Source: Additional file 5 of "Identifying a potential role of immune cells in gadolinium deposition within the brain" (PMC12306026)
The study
The authors ask whether human blood immune cells can take up gadolinium-based MRI contrast agents, and how such cells interact with an in vitro model of the human blood-brain barrier. The model is a layer of brain microvascular endothelial cell-like cells made from human induced pluripotent stem cells.

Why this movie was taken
It shows human monocytes perfused over the endothelial layer, which had been stimulated with TNFα and IFNγ for 16 h to mimic inflammation. The caption does not say whether these monocytes received contrast agent. Imaging is unlabelled phase contrast, 10x objective, one frame every 10 s; no scale bar. The clock (top left) is mm:ss; the red arrow (top right) gives flow direction. Monocytes accumulate at low shear (0.1 dyne/cm²) for about the first four minutes, then shear is raised to 1.5 dynes/cm² (labelled "Shear phase"). Coloured circles were added by the authors to pick out example cells, a different colour for each behaviour category. File numbering was corrected after publication, so the immune cell type is not fully certain.

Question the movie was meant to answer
How do the immune cells behave on the endothelial layer under flow?

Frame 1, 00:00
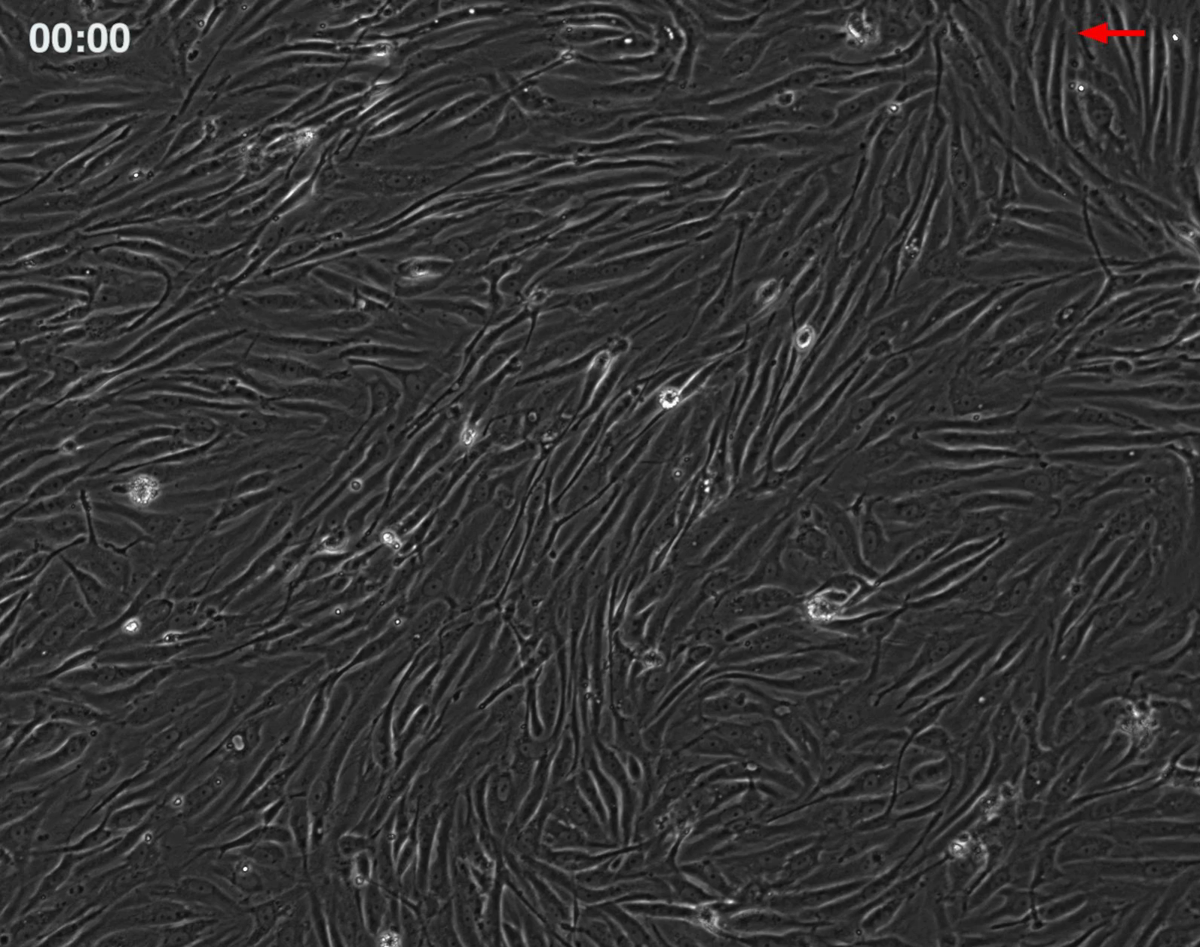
The endothelial layer here stands in for the wall of an inflamed brain microvessel: stem-cell-derived endothelial cells that normally seal the blood off from the brain. In other work, TNFα and IFNγ make endothelium display adhesion molecules such as ICAM-1 and VCAM-1, and chemokines. Monocytes slowed by these cues arrest through activated integrins (α4β1, LFA-1, Mac-1), then flatten, polarise and crawl in search of a place to cross. Low shear gives them time to bind; the later rise to 1.5 dynes/cm² will test whether those bonds hold and what attached cells do next: detach, crawl or cross. Phase contrast helps, because a leukocyte above the layer is bright and turns dark as it slips beneath.

At this moment the endothelium appears essentially confluent and almost free of immune cells. Its thin, spindle-shaped cells pack side by side in swirling domains that point different ways, so neighbour contact, rather than flow, probably sets their alignment; the elongated shape may partly reflect the cytokines. The few scattered round, bright cells vary in size and texture. Some are probably rounding, dividing or dying endothelial cells, others perhaps early monocytes; one still frame cannot separate them. Accumulation has yet to begin in earnest.

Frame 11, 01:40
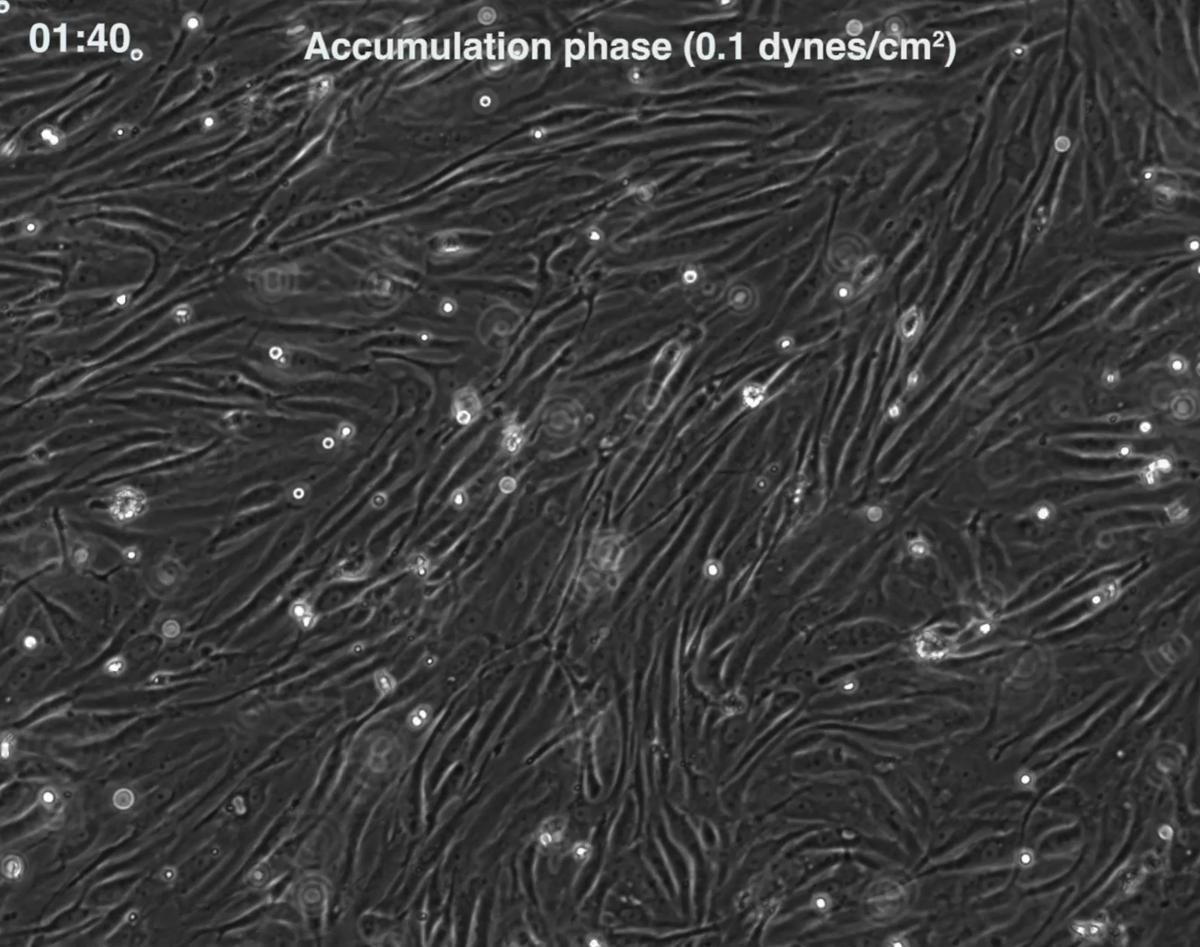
The monocytes have now reached the endothelium and are sampling it, but few have yet committed to staying. The suspension front arrived around 00:50, when cells swept past as streaks parallel to the flow, too fast to be caught by the wall. By 01:10 they had slowed, and dozens now lie near the layer as compact, bright spheres, while faint ringed cells are still suspended above the focal plane.

Most positions change from frame to frame, so these cells are probably drifting, rolling or binding only briefly. Selectins and α4β1–VCAM-1 could provide such short-lived bonds, but 10 s sampling cannot separate these behaviours. No cell has clearly flattened, polarised or darkened, so crawling and crossing have not visibly begun.

The endothelium remains continuous. Its larger bright cells were present before the front arrived and kept their place among their neighbours, so they are probably part of the layer rather than early monocytes as I had allowed.

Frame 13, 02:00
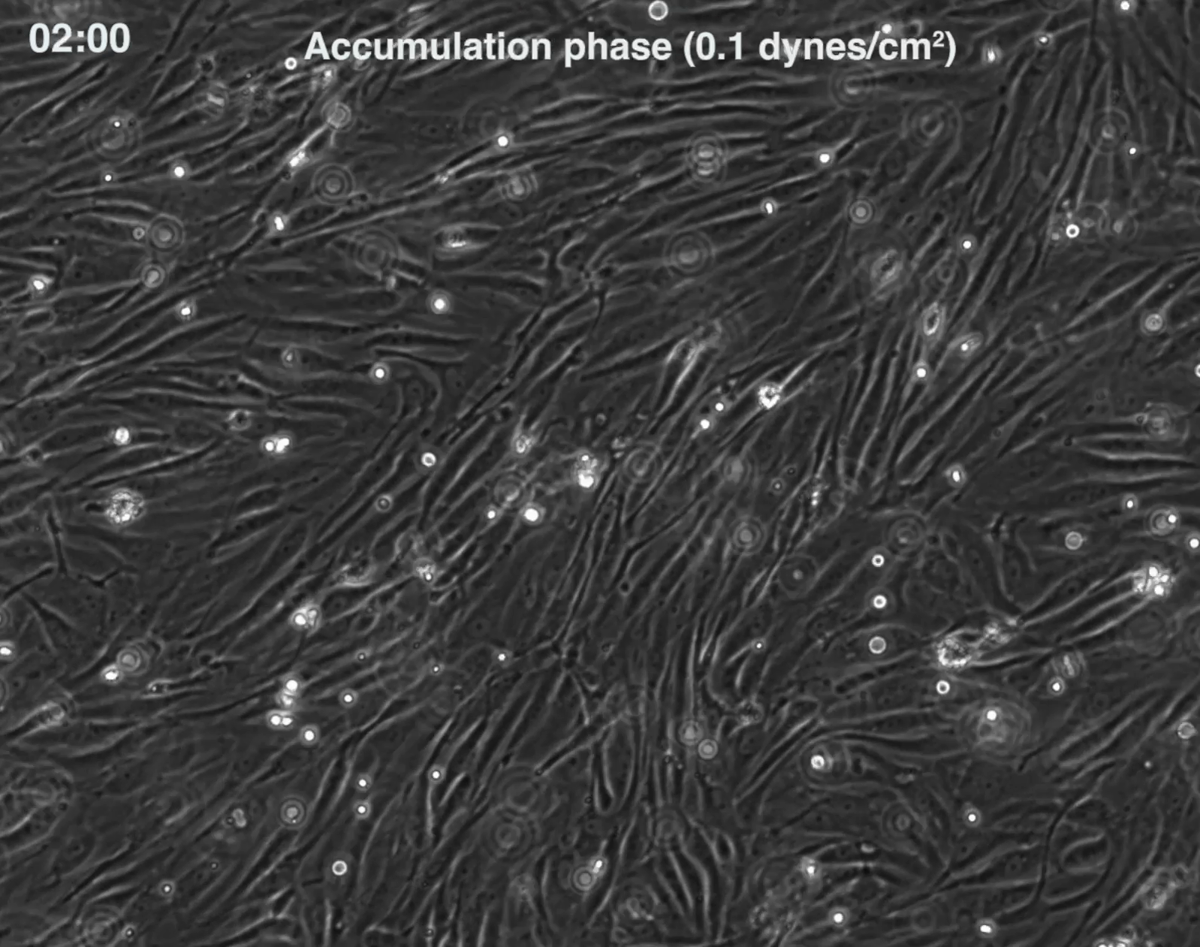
Monocytes are beginning to gather in small groups on the endothelium, although most single cells are still passing by. By 01:50 several compact clusters had appeared, and at 02:00 groups remain at three of those sites, at nearly the same place among the endothelial cells. Two are now smaller or rearranged, so some members may have let go.

This suggests that a subset is held for at least seconds, by integrin bonds or repeated short-lived tethers. Patches of endothelium rich in VCAM-1 or ICAM-1 could favour such grouping. Alternatively, attached leukocytes may catch others directly, or clumps may have formed in suspension before landing. The images cannot choose between these, and 10 s sampling could let a new cell replace a departed one unnoticed.

The clustered monocytes remain round and bright, without clear spreading or polarisation, so firm arrest is not yet established. The endothelium shows no visible gaps.

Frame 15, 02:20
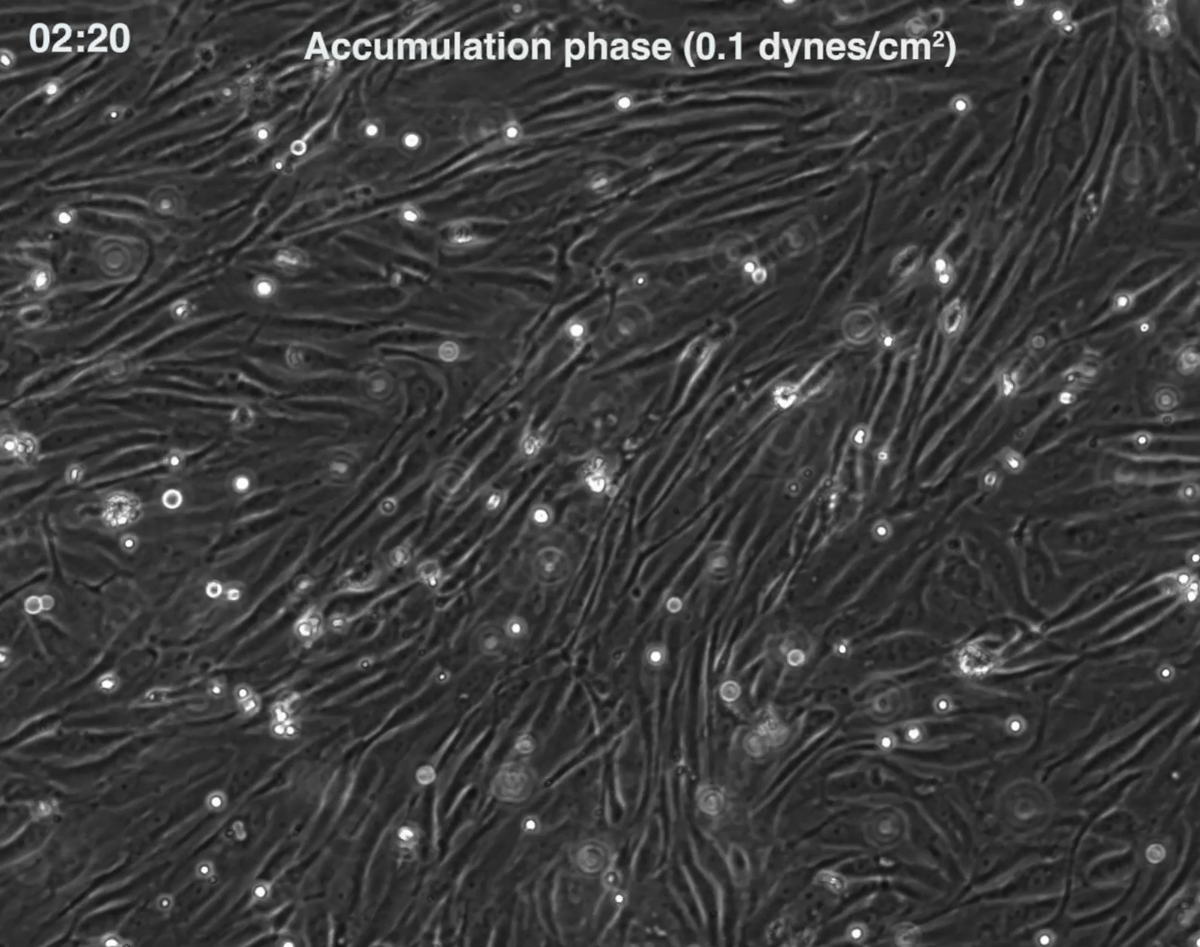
A small fraction of monocytes is now holding on against the low shear, while most still move past. One round monocyte near the middle of the layer keeps its place among the same endothelial cells at 02:00, 02:10 and 02:20, although the cell beside it at 02:00 is gone ten seconds later. Steady replacement at the same spot is therefore less likely, and early arrest through α4β1 or β2 integrins more so, though a prolonged tether would look the same. A touching pair in the lower left has likewise kept its place since 01:50.

Groups also persist at several sites, with some reshuffling, whereas a pair and a row of three single cells seen at 02:00 have left. Such selectivity could reflect patchy VCAM-1, ICAM-1 or chemokine on the endothelium, or differing activation among the monocytes.

The held cells remain round and bright, so spreading and crawling are not evident. The endothelium itself does not move: the view is being steadily magnified, so outward displacements shared with it should not be read as migration.

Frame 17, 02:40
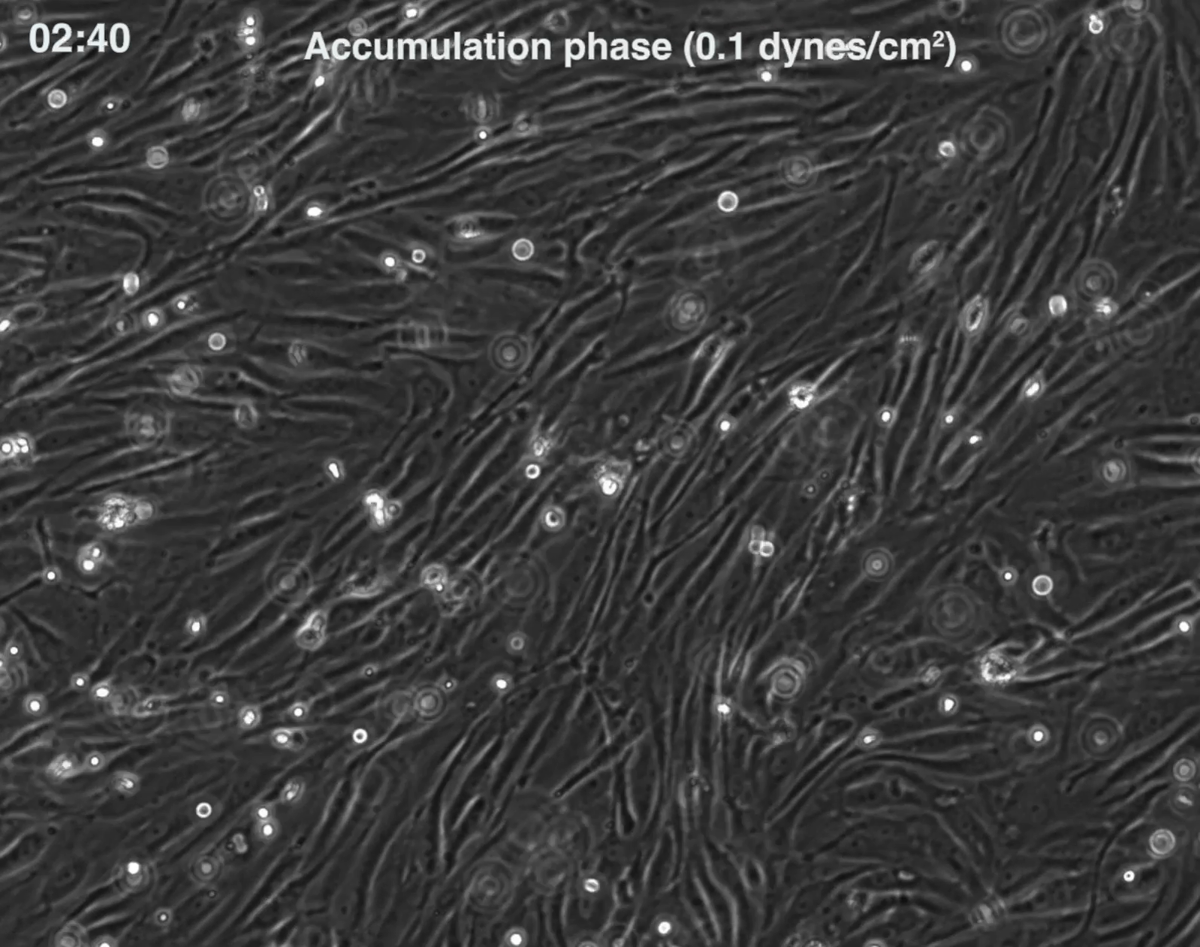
Firm arrest is becoming more convincing, and flattening has probably begun at two sites. The central monocyte has kept its place among the same endothelial cells from 02:00 through 02:40. By 02:30 its uniformly bright body has become a ring with a darker interior, as expected if it is beginning to flatten onto the endothelium through integrin bonds, though a small focus change could look the same. At least three other monocytes, well apart, also stay with their endothelial neighbours from 02:20 to 02:40.

The lower-left cluster has largely broken up, but the touching pair at its base, in place since 01:50, remains. By 02:40 one member is still bright while a dark disc lies against it where the other had been. If that is the same cell, it flattened within about a minute of landing, and its bright partner in the same focus argues against defocus. Joining a group does not ensure retention, but neither does the group's break-up remove cells with their own anchorage.

Most cells still pass through, and new pairs and clusters have landed elsewhere. No crawling or crossing is evident, and the endothelium remains continuous.

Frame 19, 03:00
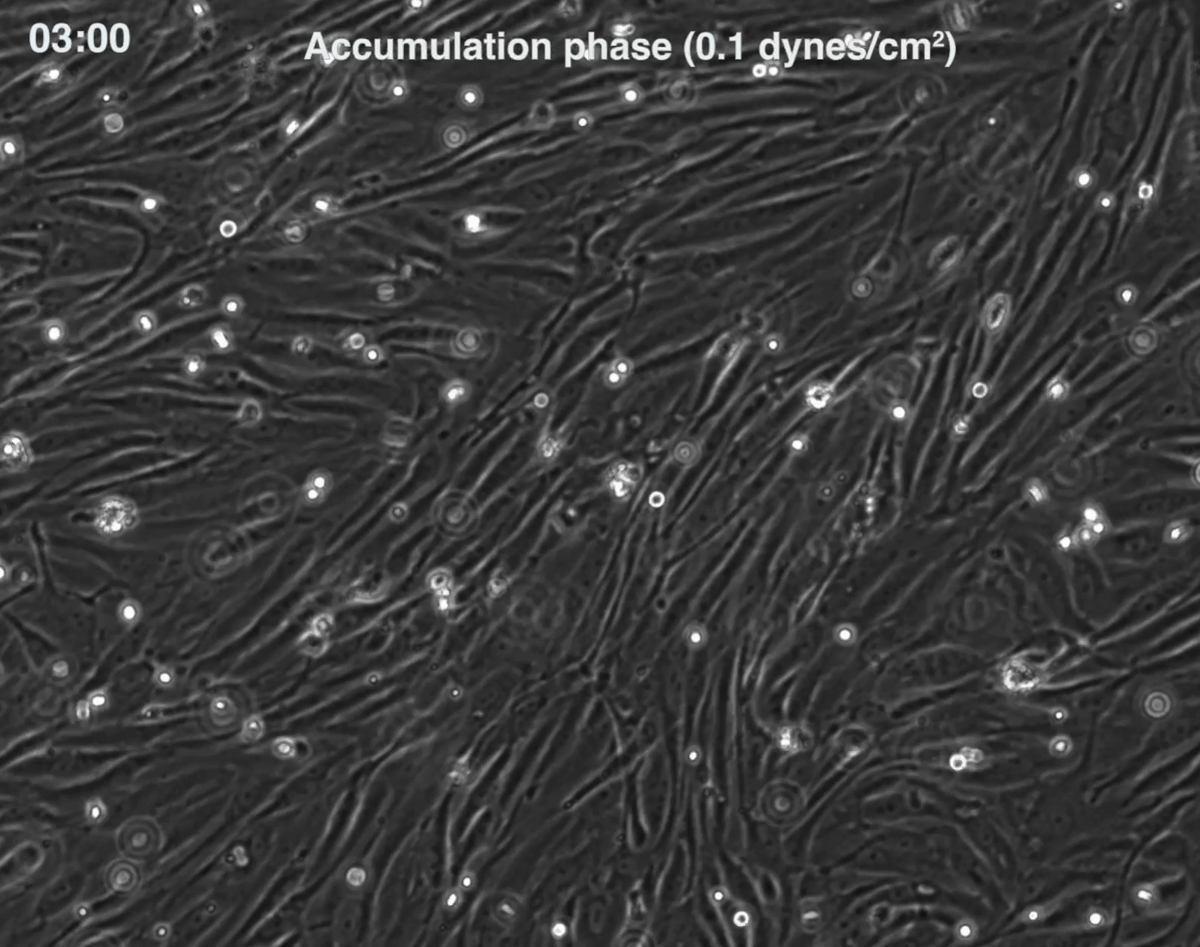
Some monocytes now hold against the low shear, and the central one may be moving from arrest to spreading. Through 02:50 and 03:00 it keeps its place among the same endothelial neighbours but loses its bright rim, leaving a dim, irregular body with a small bright spot. That fits integrin-anchored actin pushing the membrane outward, making the cell thinner so it refracts less light. Other attached cells stay bright, so a general focus change is a weaker explanation than I allowed. Nothing of this form lay there before the monocyte landed, so detachment that merely exposes the layer is also unlikely. Dimming alone does not show crossing: a monocyte flattened on top of the endothelium also loses brightness.

At least four other round monocytes, in the lower left and right of the layer, stay with their neighbours throughout, so cells attached side by side are at different stages, perhaps reflecting different arrival times or activation. Meanwhile several groups leave and a new cluster of about four appears on the right, so capture is still highly selective. No sustained crawling is evident.

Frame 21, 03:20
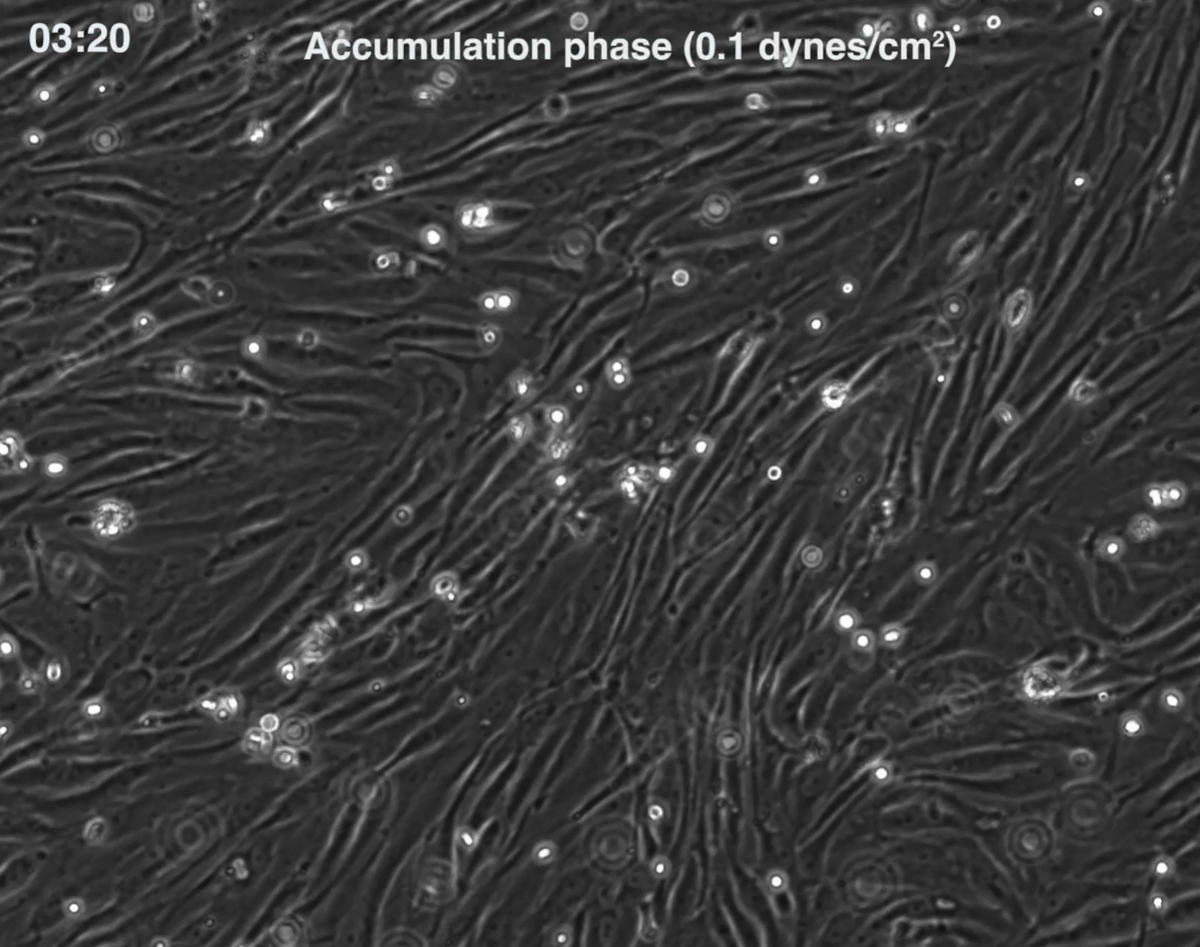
More monocytes are now holding, and new arrivals tend to collect beside those already attached. A round monocyte on the right keeps its endothelial neighbours throughout and gains two companions by 03:20. In the lower left, attached cells also hold their places while others join them. Captured leukocytes can tether passing ones through L-selectin and PSGL-1 in other systems, but a shared adhesive patch of endothelium, or chance landing, would look similar here.

Spreading also seems to be starting in more than one place. An attached monocyte on the right goes from bright and compact to a dim, ringed body over 20 s, and one in the lower left fades too, while nearby cells stay bright. This probably reflects integrin-supported flattening; crossing is not shown.

Capture remains reversible: the cluster of four on the right at 03:00 is gone by 03:10, when a pair has settled close by and then stays. No sustained crawling is evident, and the endothelium shows no gaps.

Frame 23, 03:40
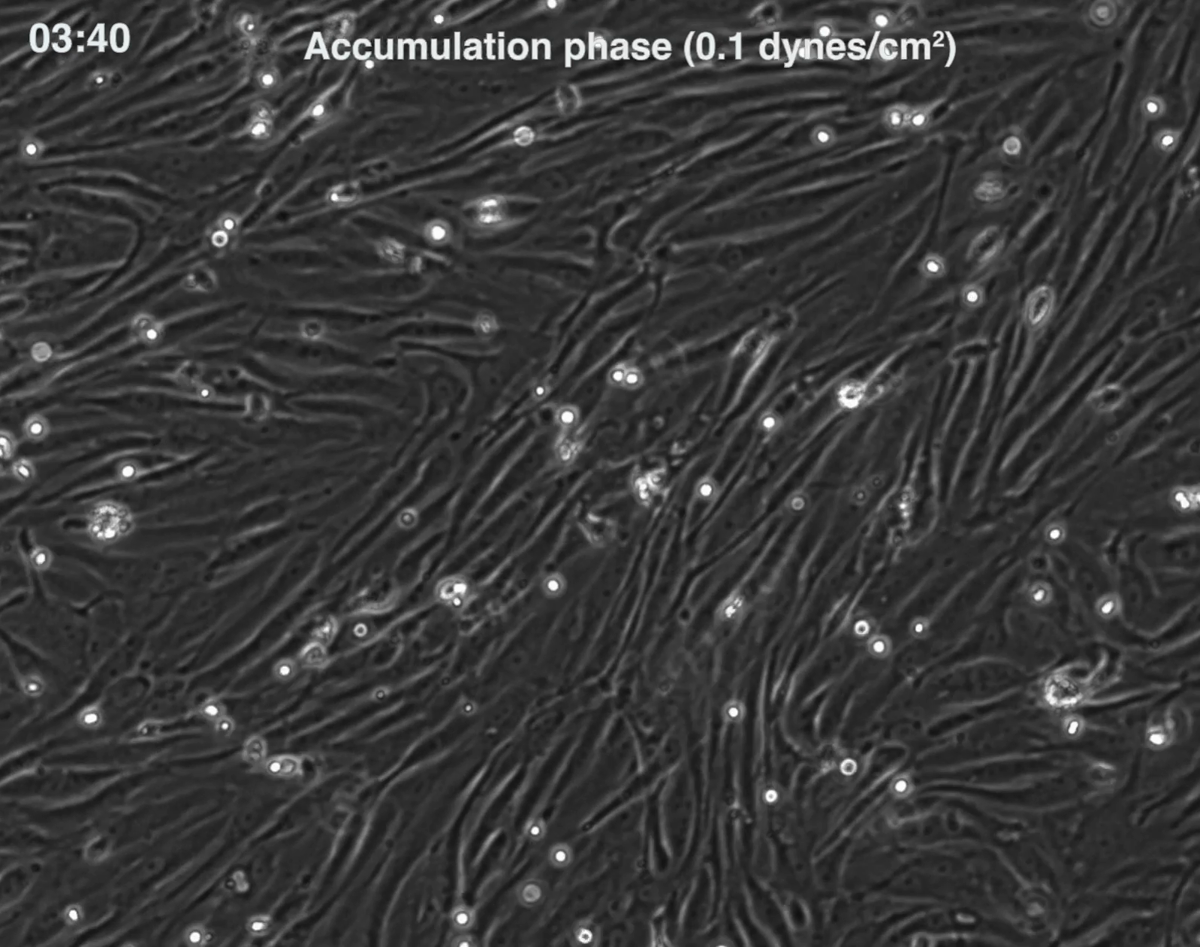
The accumulation is resolving into a few persistent holders surrounded by companions that come and go. On the right, one monocyte stays with its endothelial neighbours from 03:20 to 03:40 while both its partners leave by 03:30 and others settle around it. That weakens the idea that its companions of 03:20 had firmly arrested, and suggests brief contacts, through selectins or weak integrin bonds, around one stronger anchorage. Near the centre a group thins to a bright cell and a dim one, whereas two pairs toward the right stay whole.

Another central pair turns gradually about itself, as if one cell pivots around its anchored partner. Flow could swing it, or it could be crawling briefly; sampling every 10 s cannot exclude replacement.

An attached cell on the right fades from a ring to a thin, irregular outline without leaving its place. If it is a monocyte, this fits further flattening; crossing is still unproven. The endothelium remains continuous.

